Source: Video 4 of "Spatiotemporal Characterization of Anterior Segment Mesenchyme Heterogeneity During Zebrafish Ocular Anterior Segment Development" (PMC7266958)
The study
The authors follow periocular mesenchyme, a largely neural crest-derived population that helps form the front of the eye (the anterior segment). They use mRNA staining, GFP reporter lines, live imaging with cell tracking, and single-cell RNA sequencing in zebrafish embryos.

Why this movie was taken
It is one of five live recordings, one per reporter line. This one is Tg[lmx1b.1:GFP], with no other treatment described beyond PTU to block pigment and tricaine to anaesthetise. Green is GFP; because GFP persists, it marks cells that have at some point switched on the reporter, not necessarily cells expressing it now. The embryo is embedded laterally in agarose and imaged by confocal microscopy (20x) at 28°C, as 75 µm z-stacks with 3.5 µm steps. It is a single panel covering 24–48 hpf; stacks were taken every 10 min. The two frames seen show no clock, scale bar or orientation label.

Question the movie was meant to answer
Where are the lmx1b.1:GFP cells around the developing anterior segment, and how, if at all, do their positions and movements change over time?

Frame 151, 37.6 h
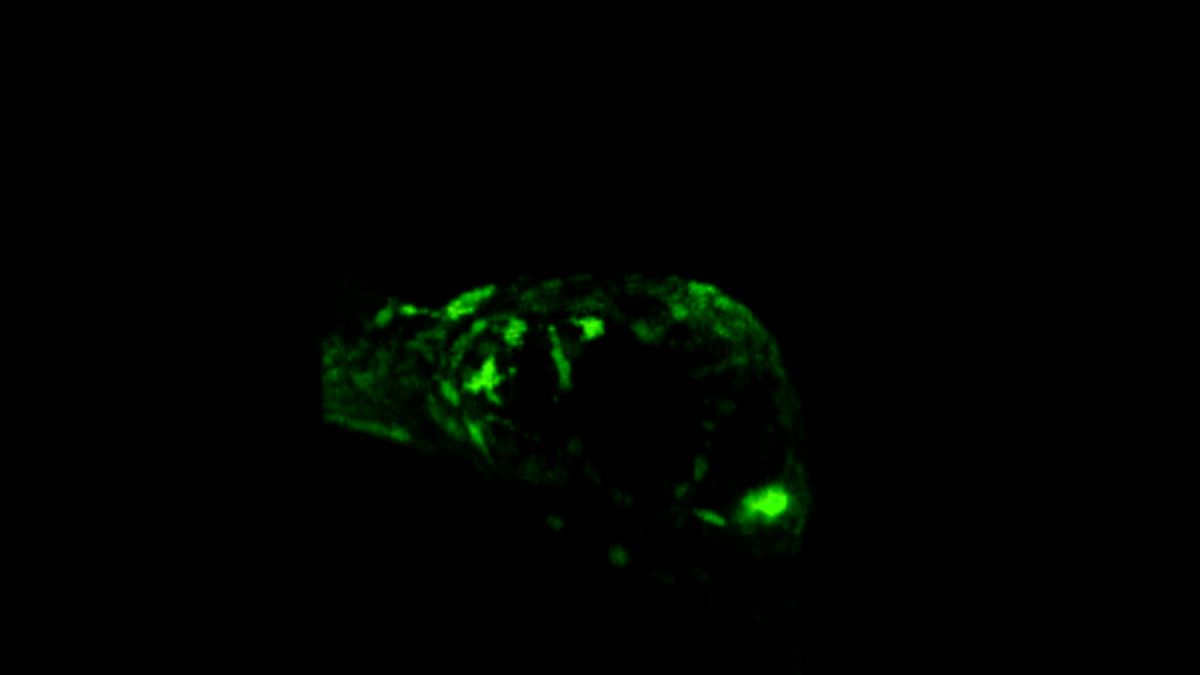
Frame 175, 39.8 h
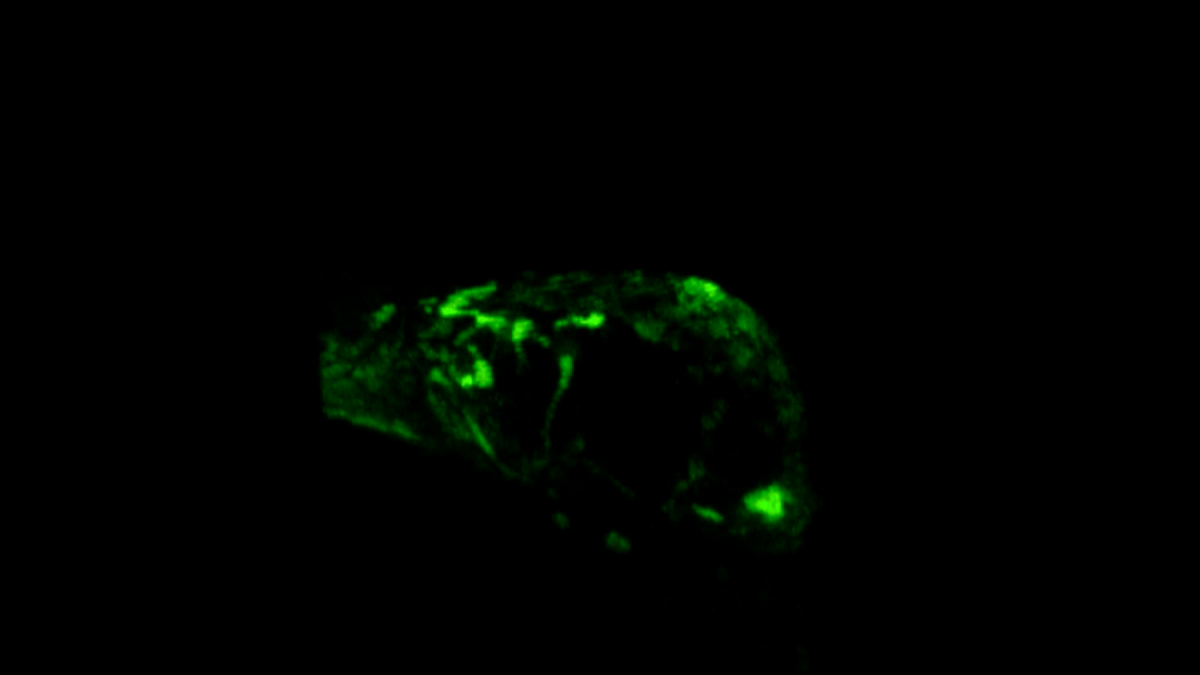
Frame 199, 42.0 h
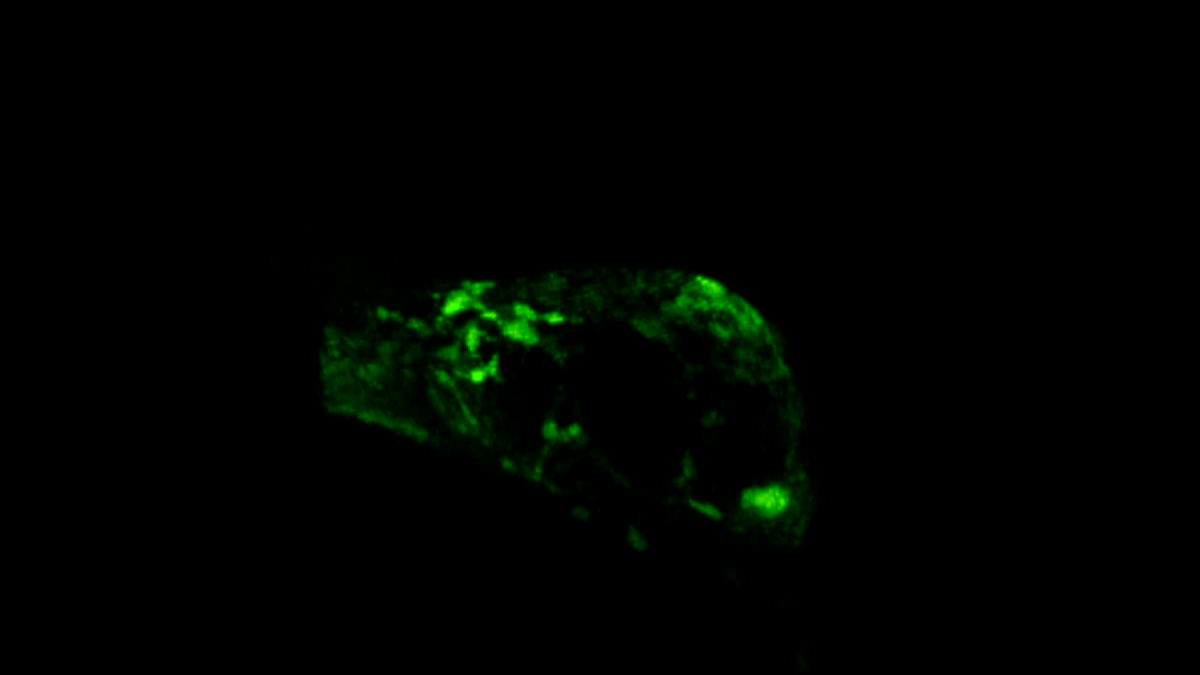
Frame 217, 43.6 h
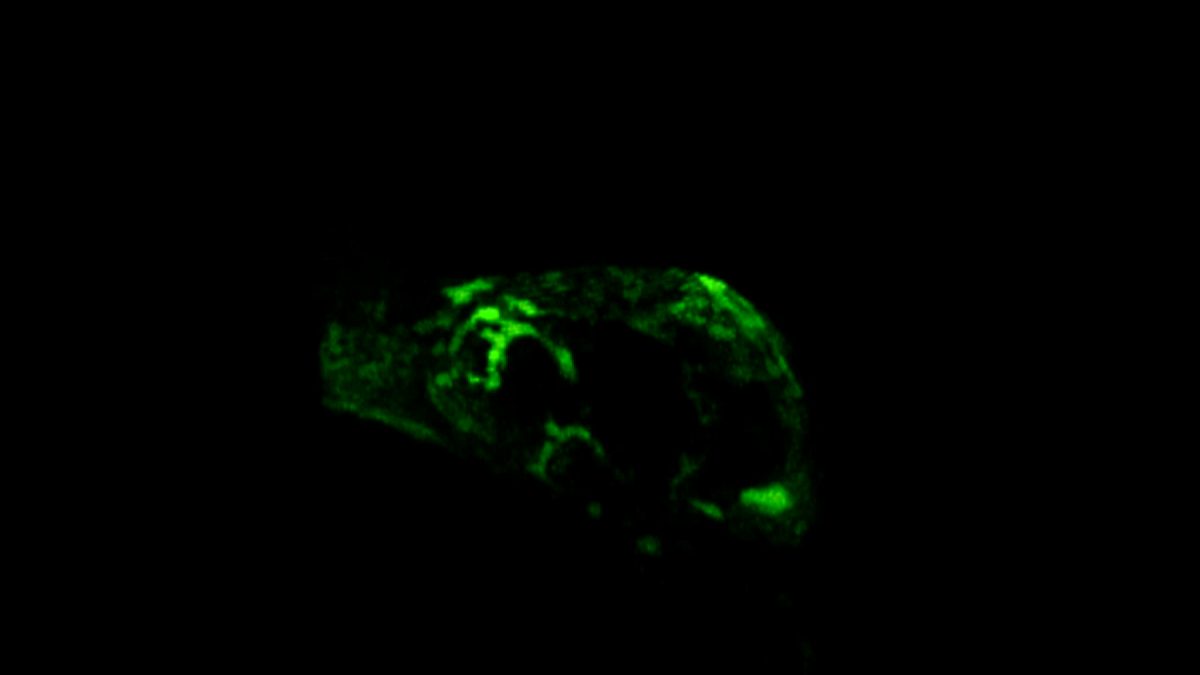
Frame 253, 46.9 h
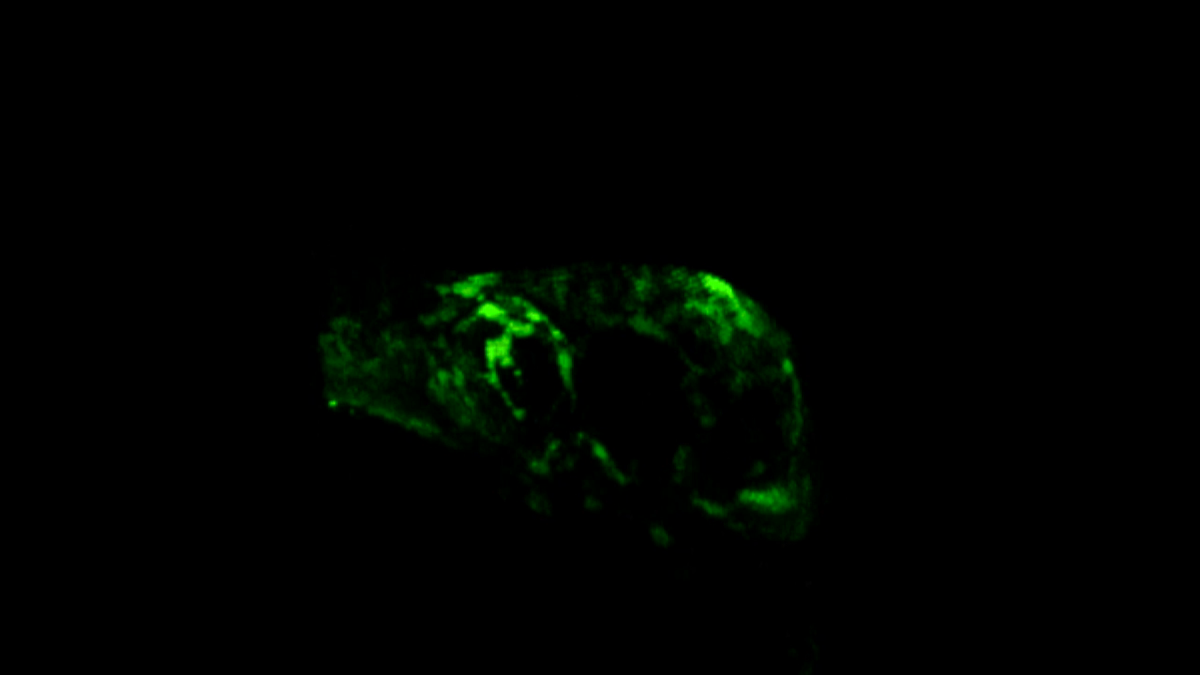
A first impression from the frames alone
A cell extends a filament along the disc edge to the ventral margin, waits, then its body appears near the far end. Seen: a spindle-shaped cell below the dorsal rim (39.0 h) has a beaded filament reaching almost to the ventral margin by 39.8 h. The filament thickens and meets labelled tissue there by 40.5-41.1 h while the body stays near the rim through 41.8 h. At 42.0 h the old body site is nearly empty and a two-lobed body lies far along the former path. Known: some migrating cells extend a long leading process first and then move the nucleus and soma in a jump. Inference: the tip anchors ventrally before contraction pulls the soma, a stepwise mode and not continuous crawling, possibly set by the lens border. Weak point: the jump falls between two views about 33 min apart, so a second cell could supply the ventral body.

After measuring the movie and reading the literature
Eye cell reaches first, then its body jumps
In one living zebrafish eye, one labelled cell beside the probable lens sends a long thin arm to the lower eye margin, holds it for one to two hours, and then what is probably the same cell's body appears about 40% further along that path within a single half-hour time step.

The deciding test of identity could not be run. The file holds only 45 distinct images, each repeated six times, and the jump falls between two of them. The paper's stacks were taken every 10 min but are not in this movie. What follows concerns one cell in one embryo.

As periocular mesenchyme spreads over the eye, an lmx1b.1:GFP cell on the temporal side (by Fig 4's orientation) of the clear, probably lens, disc hangs below the dorsal rim. It sends a process along the disc edge that is continuous with the labelled ventral margin in three images, frames 181, 187 and 193. The body drifts only 9 px from frame 157 to 193. In the next image its site is empty, and a two-lobed body lies 54 px further along the same path, where it stays. The ventral end keeps its position.

Is it the same cell? I judge 75% likely. Signal falls dorsally and rises ventrally in the same step while the rim does not brighten. Dim signal on the old path shortens over the next two images. Against this, the ventral gain (437) exceeds the measured loss (377), box totals also vary when nothing jumps, the dim strand is near the haze level, and tissue refills the old site from above soon afterwards. A faint ventral neighbour could form the second lobe; it is less likely to form the main one, which sits on the filament.

The cause is untested. Anchoring, contraction, rear release and lens guidance are inference, and a fast crawl within the half-hour gap would look the same.

It does not yet generalise. None of 3 other reporter recordings shows the full sequence. In foxd3:GFP a body shifts about 65 px in one step and partly returns; in sox10:RFP a process is put out and withdrawn with the body left behind; in foxc1b:GFP I saw none in the window viewed. So reaching does not predict jumping.

The source paper reports pausing and filopodia and plots mean speeds; Figs 3 and 4 do not show the step, though one Fig 4A panel catches the early process. The nearest movement in print that I opened is the two-step migration of neurons; ocular crest is known to move as single filopodial cells. What remains new is one live example in this cell type. The original 10-min stacks would settle it. By eye, tracking movies S9 and S10 may be swapped.

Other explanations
1. A ventral cell already present brightens while the dorsal cell leaves the stack or fades: ~13%. For: a faint cell at about (578,440) in frames 163-193 lies next to the new body, the new-body gain exceeds the loss, and the second lobe overlaps its place. Against: the main lobe is at (551,430) on the filament, a dim blob remains near (582,440), and both changes must fall in the same step.
2. Body retracts into the dorsal rim and the detached distal part rounds up ventrally: ~5%. For: refilling of the old site at 205-217. Against: rim box does not rise at the jump (2183 to 2145), though it fluctuates by up to ~170 in a step without a jump; the tip seems to regrow from the rim arc.
3. Division, two lobes as daughters: ~5%. Against: lobes become one arch by 217-229, no rounding seen; a 30-min gap cannot exclude it.
4. Drift, gain or repeated frames as the whole cause: ~2%.
Mechanisms within the same-cell reading (contraction, rear release, fast crawling; lens guidance) are not separable with this movie.

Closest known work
Nearest for the cells: PMC7266958 (source, passages read), same cells with pausing and filopodia and mean speeds; no process-first, body-later step found in the passages read.
Nearest for the movement: PMC7490296 (review, passages read), migrating neurons alternate leading-process extension and body translocation; same two-step form, different cell type.
PMC7323998 (passages read): ocular neural crest moves as single mesenchymal cells with filopodia over the dorsal rim to the distal eye; lens signals help build the anterior segment; no extend-wait-jump in the passages read.
PMC4301650 (passages read): Fascin1-dependent neural crest filopodia; no body jump found.
PMC8916771 (passages read): chick periocular crest on nephronectin; no stepwise body movement found.
PMC4764569 (abstract in search only, not opened): long projections of zebrafish pigment lineage used for signalling.
Left as new: one live example of this two-step form in an lmx1b.1:GFP periocular cell.

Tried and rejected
Intermediate images between 193 and 199: none. Drift, saturation, gain: not the cause. Retraction into the rim: rim box not raised, but its step-to-step noise limits the test. Pre-existing ventral cell: dim blob remains, weakened and not excluded. Authors' tracks: cell not identifiable. Repeats: S2 partial and reversed, S5 opposite, S1 none in window. Main movie frames 67-91, another cell curves a process and its bright mass shifts ventrally: viewed, not measured, not counted.

